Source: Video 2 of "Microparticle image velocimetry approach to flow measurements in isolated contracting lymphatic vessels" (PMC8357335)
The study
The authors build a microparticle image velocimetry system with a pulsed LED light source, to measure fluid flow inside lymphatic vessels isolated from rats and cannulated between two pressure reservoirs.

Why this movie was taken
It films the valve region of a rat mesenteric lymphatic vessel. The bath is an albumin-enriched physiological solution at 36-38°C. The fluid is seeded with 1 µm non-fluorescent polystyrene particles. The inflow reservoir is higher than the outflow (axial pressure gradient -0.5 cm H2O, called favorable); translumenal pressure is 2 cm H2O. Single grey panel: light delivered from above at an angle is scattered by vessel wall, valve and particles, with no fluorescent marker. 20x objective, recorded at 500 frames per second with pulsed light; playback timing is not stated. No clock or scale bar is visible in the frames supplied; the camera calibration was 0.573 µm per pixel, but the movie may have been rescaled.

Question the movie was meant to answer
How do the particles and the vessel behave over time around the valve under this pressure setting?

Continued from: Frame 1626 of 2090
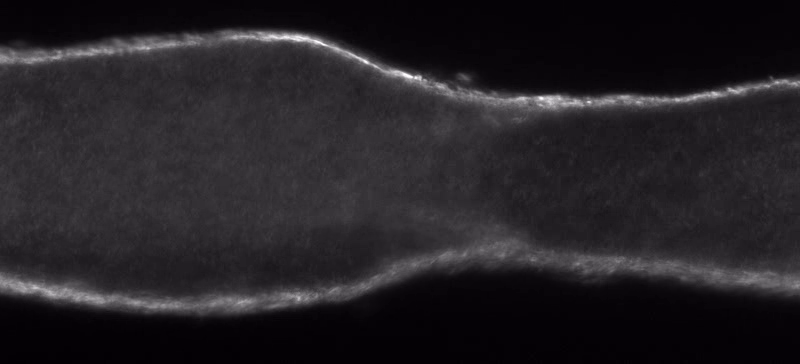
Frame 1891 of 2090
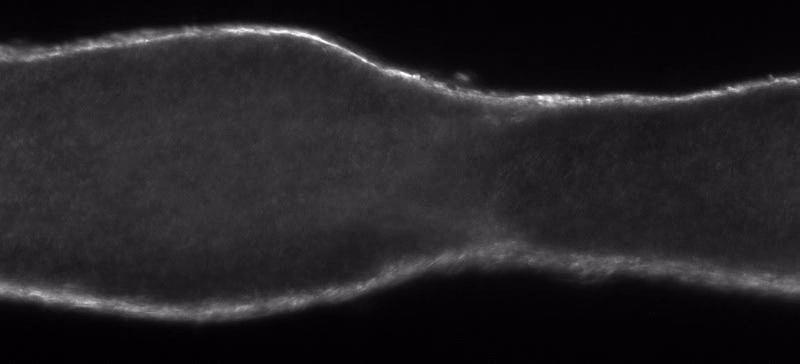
The lymphatic muscle finishes relaxing here, and the vessel approaches its diastolic plateau. The sinus gains about 4% at its widest part and 2-3% at its outer end, while the far end of the tube gains only 1-2%. Most of the outward movement of the sinus is done by about frame 1714, and from about 1803 it nearly stops. Wall landmarks do not slide. The sinus is again about 1.7 times as wide as the valve base, as in the filled state at the start, so wall elasticity and remaining resting tone probably now balance the distending pressure.

Forward flow dies down with it, from more than three times resting speed to almost the resting value. The extra flow of refilling is spent, and the small reservoir gradient is again the main drive.

If every recorded frame is kept at 500 per second, this twitch and refill took a little over 3 seconds.

The border between tube and sinus lumen sharpens and blurs from moment to moment without steady movement, probably from passing particles or small leaflet motions. No strand returns to mid-lumen, and particles pass steadily through the open valve.

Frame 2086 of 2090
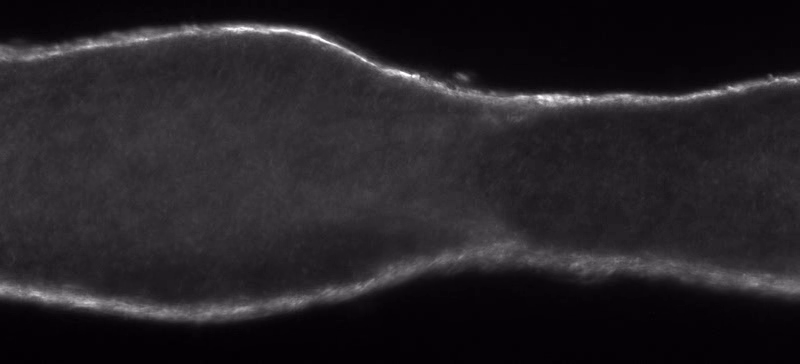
The lymphatic vessel is resting at its diastolic plateau: the walls of the sinus, valve base and tube hold their positions to within about 1%, with no lengthwise slide and no sign of a second contraction before the recording ends. The lymphatic muscle is therefore probably at its resting tone, with wall elasticity balancing the distending pressure until the next spontaneous twitch. If all frames are kept at 500 per second, the walls have been nearly still for over half a second.

The fluid has returned to its passive state as well. Particles drift steadily forward from tube to sinus at the same speed as before the twitch, about twice as fast in the tube as in the wider sinus. With the vessel's volume steady, this is through-flow driven by the reservoirs and not filling. In the sinus it is fastest in the middle and almost still beside the wall behind the presumed leaflet, with no backward stream, so I see no vortex there in this plane.

The border between tube and sinus lumen only flickers, the darker pocket persists, and no strand crosses mid-lumen, as expected for a valve held open by the favorable gradient.

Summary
A collecting lymphatic drives lymph by rhythmic contraction of its muscular wall, while one-way leaflets limit backflow. Times assume every frame was kept at 500 per second. The vessel began filled, with steady forward flow through an open valve. One probable spontaneous twitch started near 0.3-0.35 s (frames 150-174), and forward flow rose to nearly three times resting by about 0.6 s (290-310). The upstream tube narrowed first and the sinus followed. Tube flow reversed from about 0.8 s (393), a brief reflux peaked near 0.91-0.95 s (457-477), and leaflet strands formed a V, then a Y. From about 0.96 s (480) the sinus emptied forward and the tube backward, away from the valve, until fluid nearly stopped by about 1.6 s (800). At peak constriction, the tube's far end had lost nearly half its width (minimum near 769), the outer sinus about 35-39% (near 900) and the valve base a quarter. The tube began to re-expand near 870-890, the strand faded over 933-1030, and flow into the sinus resumed near 2 s (990-1000). It surged to about seven times resting speed near 2.7-2.9 s (1345-1440), then fell to the resting value as the walls became nearly still by about 3.6 s (1803).

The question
The movie answers the question well for the vessel and for particle direction and relative speed. The favorable gradient drove steady forward flow at rest (frames 1 and 2086) and did not abolish phasic contraction. During the twitch, flow was first boosted (around 300), then reversed (457-477), divided at the valve (501-651), stopped (about 800-990) and surged during refilling (1386). Leaflet strands appeared with the reflux and left as forward flow returned, so the valve very probably closed for about 1 s and then reopened. A small leak is not excluded. True speeds are not given because the scale of this file is uncertain. The paper's third movie, of what looks like the same valve, shows almost no resting flow but a similar reversal, stop and surge.

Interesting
First, flow was fastest during relaxation, not contraction. Only a small part was needed to fill the visible sinus, so most passed downstream. Suction by the expanding wall is known in isolated rat mesenteric lymphatics (PMC5608746) and may explain it. The surge is clear, its cause inferred. Pressure recordings on both sides of the valve would test it.

Second, the valve let a brief reflux pass before it checked the flow, roughly 0.05 s at its strongest. Open-biased leaflets need a minimum pressure difference to close (PMC7464955). The sequence is clear in this twitch; how complete the seal was is not. Particles followed close to the leaflets in every original frame would show any leak.

Third, with the valve shut, the visible tube emptied backward toward the inflow, so part of its squeeze was not useful pumping. Whether another valve further upstream limits this is unknown; a wider view would tell.

Fourth, the wall slid toward the sinus, back toward the tube, then toward the sinus again, and the outer sinus reached its minimum and recovered later than the tube. Activation spreading downstream would fit the timing, but the slides could also reflect pulls from outside the view. Muscle calcium and wall strain along a longer segment would separate these.

